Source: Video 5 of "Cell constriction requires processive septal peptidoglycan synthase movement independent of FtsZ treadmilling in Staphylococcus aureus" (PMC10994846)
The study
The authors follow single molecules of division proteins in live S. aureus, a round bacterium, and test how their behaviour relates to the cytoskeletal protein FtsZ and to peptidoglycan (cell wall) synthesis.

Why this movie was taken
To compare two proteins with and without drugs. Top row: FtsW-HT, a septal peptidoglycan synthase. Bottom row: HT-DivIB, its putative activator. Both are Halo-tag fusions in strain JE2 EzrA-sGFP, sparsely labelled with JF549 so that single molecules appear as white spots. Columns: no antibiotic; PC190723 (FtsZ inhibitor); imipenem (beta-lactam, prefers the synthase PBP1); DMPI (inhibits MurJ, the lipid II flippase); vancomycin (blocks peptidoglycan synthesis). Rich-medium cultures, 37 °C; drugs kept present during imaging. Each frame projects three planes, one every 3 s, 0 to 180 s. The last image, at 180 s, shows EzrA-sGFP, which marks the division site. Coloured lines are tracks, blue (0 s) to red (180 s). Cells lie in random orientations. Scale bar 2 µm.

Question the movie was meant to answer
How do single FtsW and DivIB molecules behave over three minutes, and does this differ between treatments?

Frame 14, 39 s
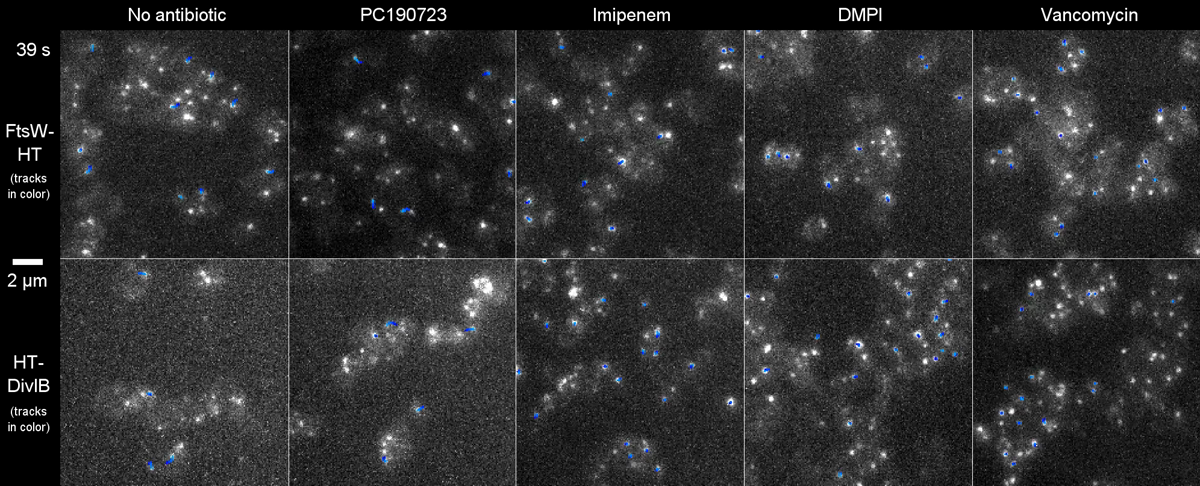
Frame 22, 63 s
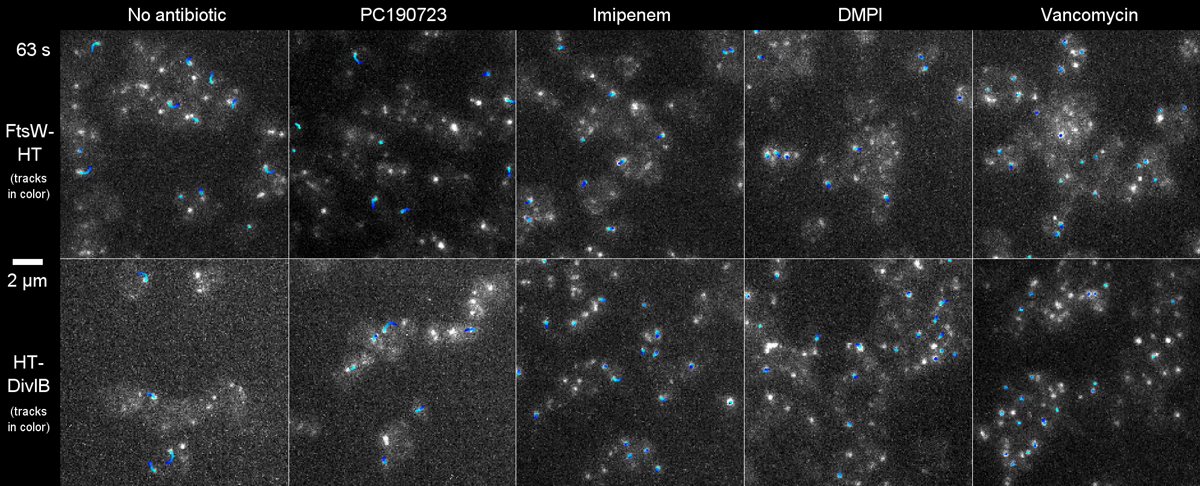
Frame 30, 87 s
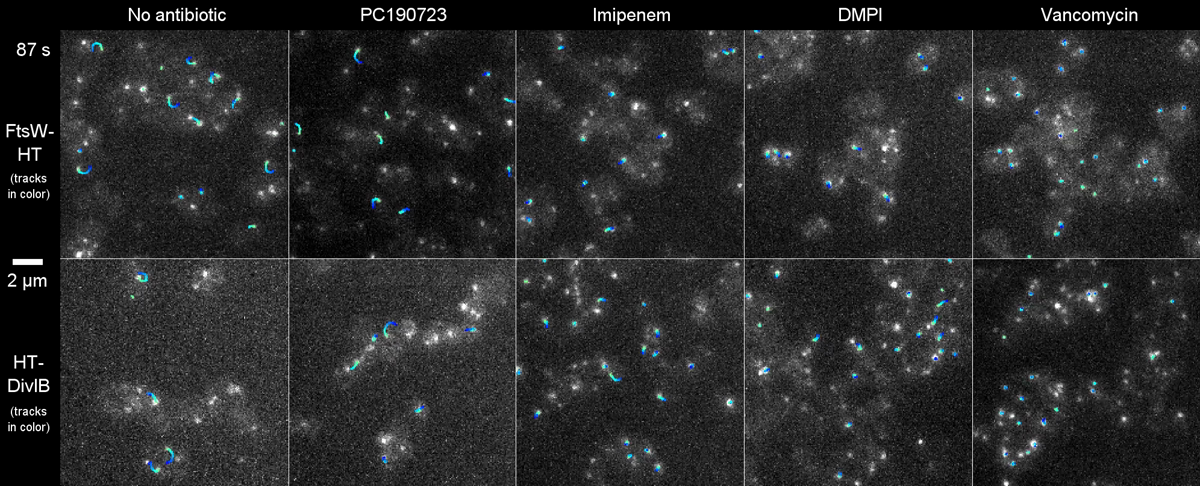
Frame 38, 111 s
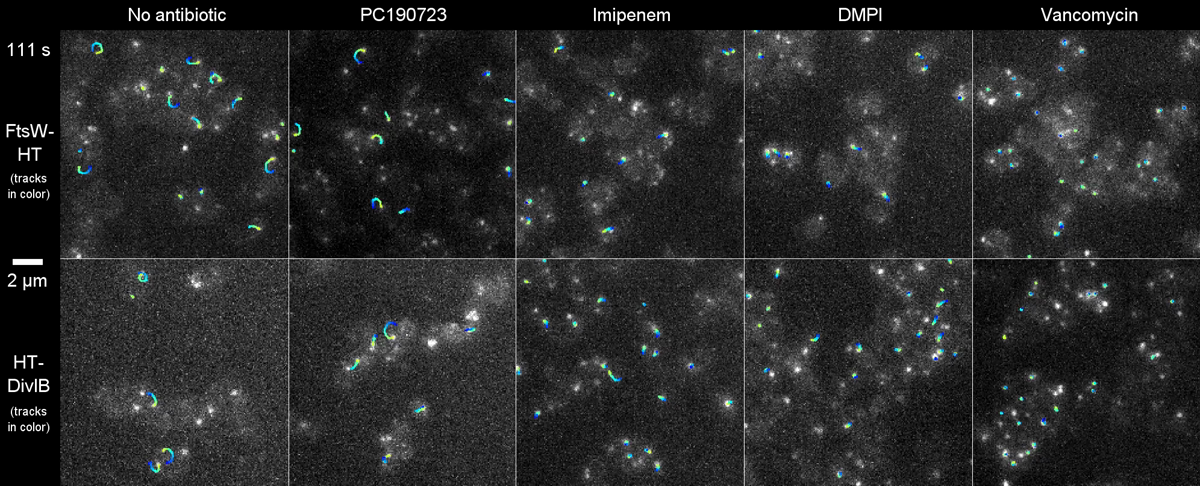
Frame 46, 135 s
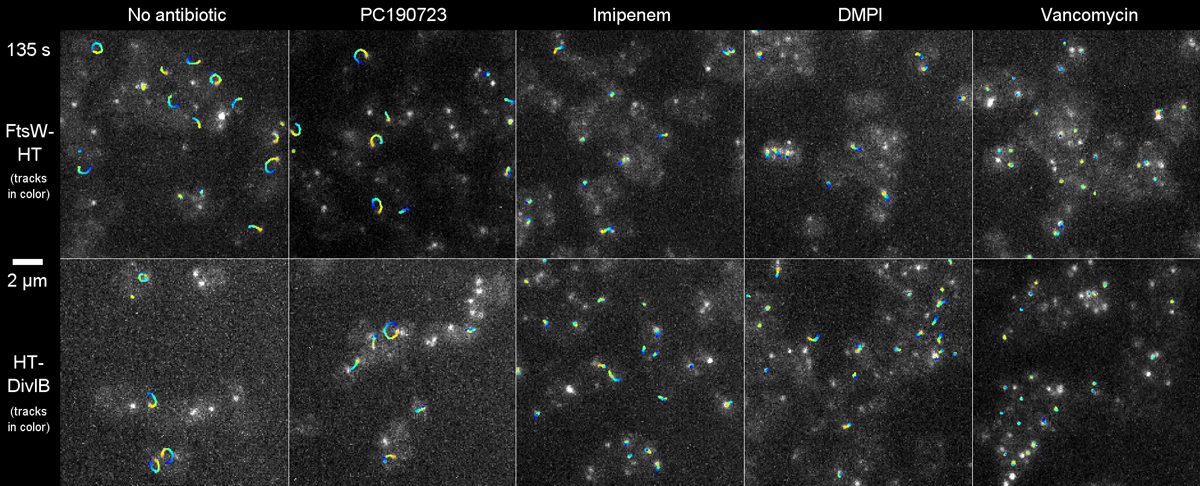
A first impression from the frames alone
Synthesis inhibitors split molecules into creepers and stallers instead of slowing all equally. Seen: under imipenem and DMPI about half of the tracked molecules creep in time order at roughly 3-6 nm/s, while close neighbours stay compact for the same period. In the DMPI FtsW row, the middle molecule advances along an edge-on band while the outer two hardly move beyond the local cell shift. Known: DMPI limits lipid II supply, and imipenem impairs crosslinking while leaving polymerisation at least partly possible. Inference: uniform substrate shortage should slow every active complex together. A split suggests either two states of the complex (engaged and disengaged) or septum-to-septum differences in residual lipid II or division stage. Imipenem and DMPI giving similar creep by different routes is also unexplained; one possibility is that crosslinking feeds back on FtsW speed.

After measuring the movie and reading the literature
Drug-slowed division proteins: no creeper–staller split shown
When wall-building drugs slow the division machinery of Staphylococcus aureus, 36 of 60 tracked molecules visibly creep and 24 look still, a mix that uniform slowing plus tracking noise and the still minority already seen without drug can reproduce, though a modest drug-caused rise in still molecules is not excluded.

FtsW and DivIB normally travel round the division ring as wall is made. The first reader saw that under DMPI or imipenem some molecules creep while close neighbours hardly move, and proposed that the drugs split the complexes into two states. Two decisive tests could not be run: correcting each track for ring tilt, and counting static molecules in the unfiltered data.

The sight itself is there. I recovered each coloured track from frame-to-frame colour change and measured projected displacement over 60 s, with vancomycin, where movement stops, as the noise floor. After drift correction 36 of 60 drug tracks exceed the floor, against 3 of 45 under vancomycin and 30 of 37 in undrugged and PC190723 cells.

Compact tracks also occur without drug: 22 of 80 undrugged wild-type tracks in this movie and Videos 7 and 8. They are commoner in the drug panels, 24 of 60 against 7 of 37 (p=0.043), though not significantly so against the 22 of 80 (p=0.147), and slowing alone pushes more molecules under the floor. So I replayed control tracks slowed down. At 0.25-0.30 of their speed they match the drug tracks, with or without added noise and with or without the PC190723 controls (best pooled KS p 0.27-0.70). Half static with the rest slowed fails in every version tried (p at most 0.009). Thirty per cent static fits equally well, and 40% is borderline.

The trio in the DMPI FtsW panel is partly drift. That panel slides up and left by about 1.4 nm/s; correction lowers the middle molecule from 4.9 to 3.6-4.0 nm/s, its neighbours staying at 2.3-2.6. The left neighbour lies at the end of a band seen nearly edge-on, where motion may point along the line of sight (inference).

The paper plots these treatments as unimodal slowed velocities and argues for one motile population (Fig. 6a,b; Fig. S12 for DMPI). Tracks with alpha below 1 were discarded first, so its histograms cannot count stationary molecules, and relative spread does widen under drug. Static and processive states of a septal synthase are published for untreated B. subtilis PBP2B, and for E. coli FtsN.

The similar creep under imipenem and DMPI holds here (KS p=0.96, 30 tracks each); the paper reports slowing by both and by loss of PBP1 transpeptidase activity. The observation is partly right; a half-and-half split is excluded, and uniform slowing with a pre-existing static minority suffices. A modest drug-caused rise in static molecules remains open.

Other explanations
1. Half-and-half split into engaged and disengaged complexes: about 5%. A static share of 50% is rejected for every template and slowing tried (best KS p 0.002-0.009), as is 60%; power against the one-state template was 0.97-1.0.
2. A modest drug-induced rise in static molecules plus slowing: about 20%. 30% static fits (best p 0.41-0.80) and 40% is not cleanly excluded (0.04-0.20); power to separate 30% from one state is 0.38.
3. Septum-to-septum differences in lipid II or stage: about 5% as the main cause, effectively untested. Pairs closer than 1.5 µm differ about as much as distant pairs (W-DMPI 0.97 vs 0.97; B-DMPI 2.24 vs 1.90; B-imipenem 1.31 vs 1.84 nm/s), on 1-9 pairs per panel, not assigned to rings.
4. Drift alone makes the creep: rejected, since 36/60 exceed the floor after correction; it inflates the DMPI FtsW panel.
5. Ring tilt hides motion at the end of an edge-on band: plausible for the trio, not measured.
6. Stray or non-septal dye: most tracks lie on EzrA signal by eye, not counted; a few isolated dots may be this.

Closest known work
Nearest: PMC10994842 (opened). B. subtilis PBP2B has immobile (38% of time) and processive (59%) states without drug, with switching; penicillin G or fosfomycin abolishes the processive state, leaving immobile and diffusive tracks. Same: coexisting static and moving septal synthase. Differs: species, vertical imaging, and drugs remove movers instead of slowing them. Left as new: only the static share in S. aureus under partial inhibition, which this movie cannot fix.
PMC9525312 (opened): E. coli FtsN has stationary and moving septal populations; with aztreonam about 90% of segments are stationary. Different protein and species.
PMC6386697 (opened): S. pneumoniae; loss of MurA1 slows bPBP2x and FtsW about 1.5-fold, methicillin nearly stops bPBP2x. No split described in the passages read.
PMC12214887 (opened): ComM reduces the average speed of the pneumococcal septal complex; not a drug.
PMC10994846: the source paper (opened).

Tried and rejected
Alpha from overlay tracks: too noisy at pixel resolution (only 6/16 undrugged FtsW tracks reach 1), so v60 was used. First image registration failed on a function argument; the second stalled at zero in some panels and was redone on a grid. BIC on linear v60 contradicts the log version for controls and splits vancomycin; BIC on log v60 detects small static shares poorly, so neither is relied on. Adding vancomycin noise to control tracks counts noise twice; replay without it gives the same conclusion at slowing 0.30. Neighbour variance too sparse. Ring-by-ring tilt correction not attempted.

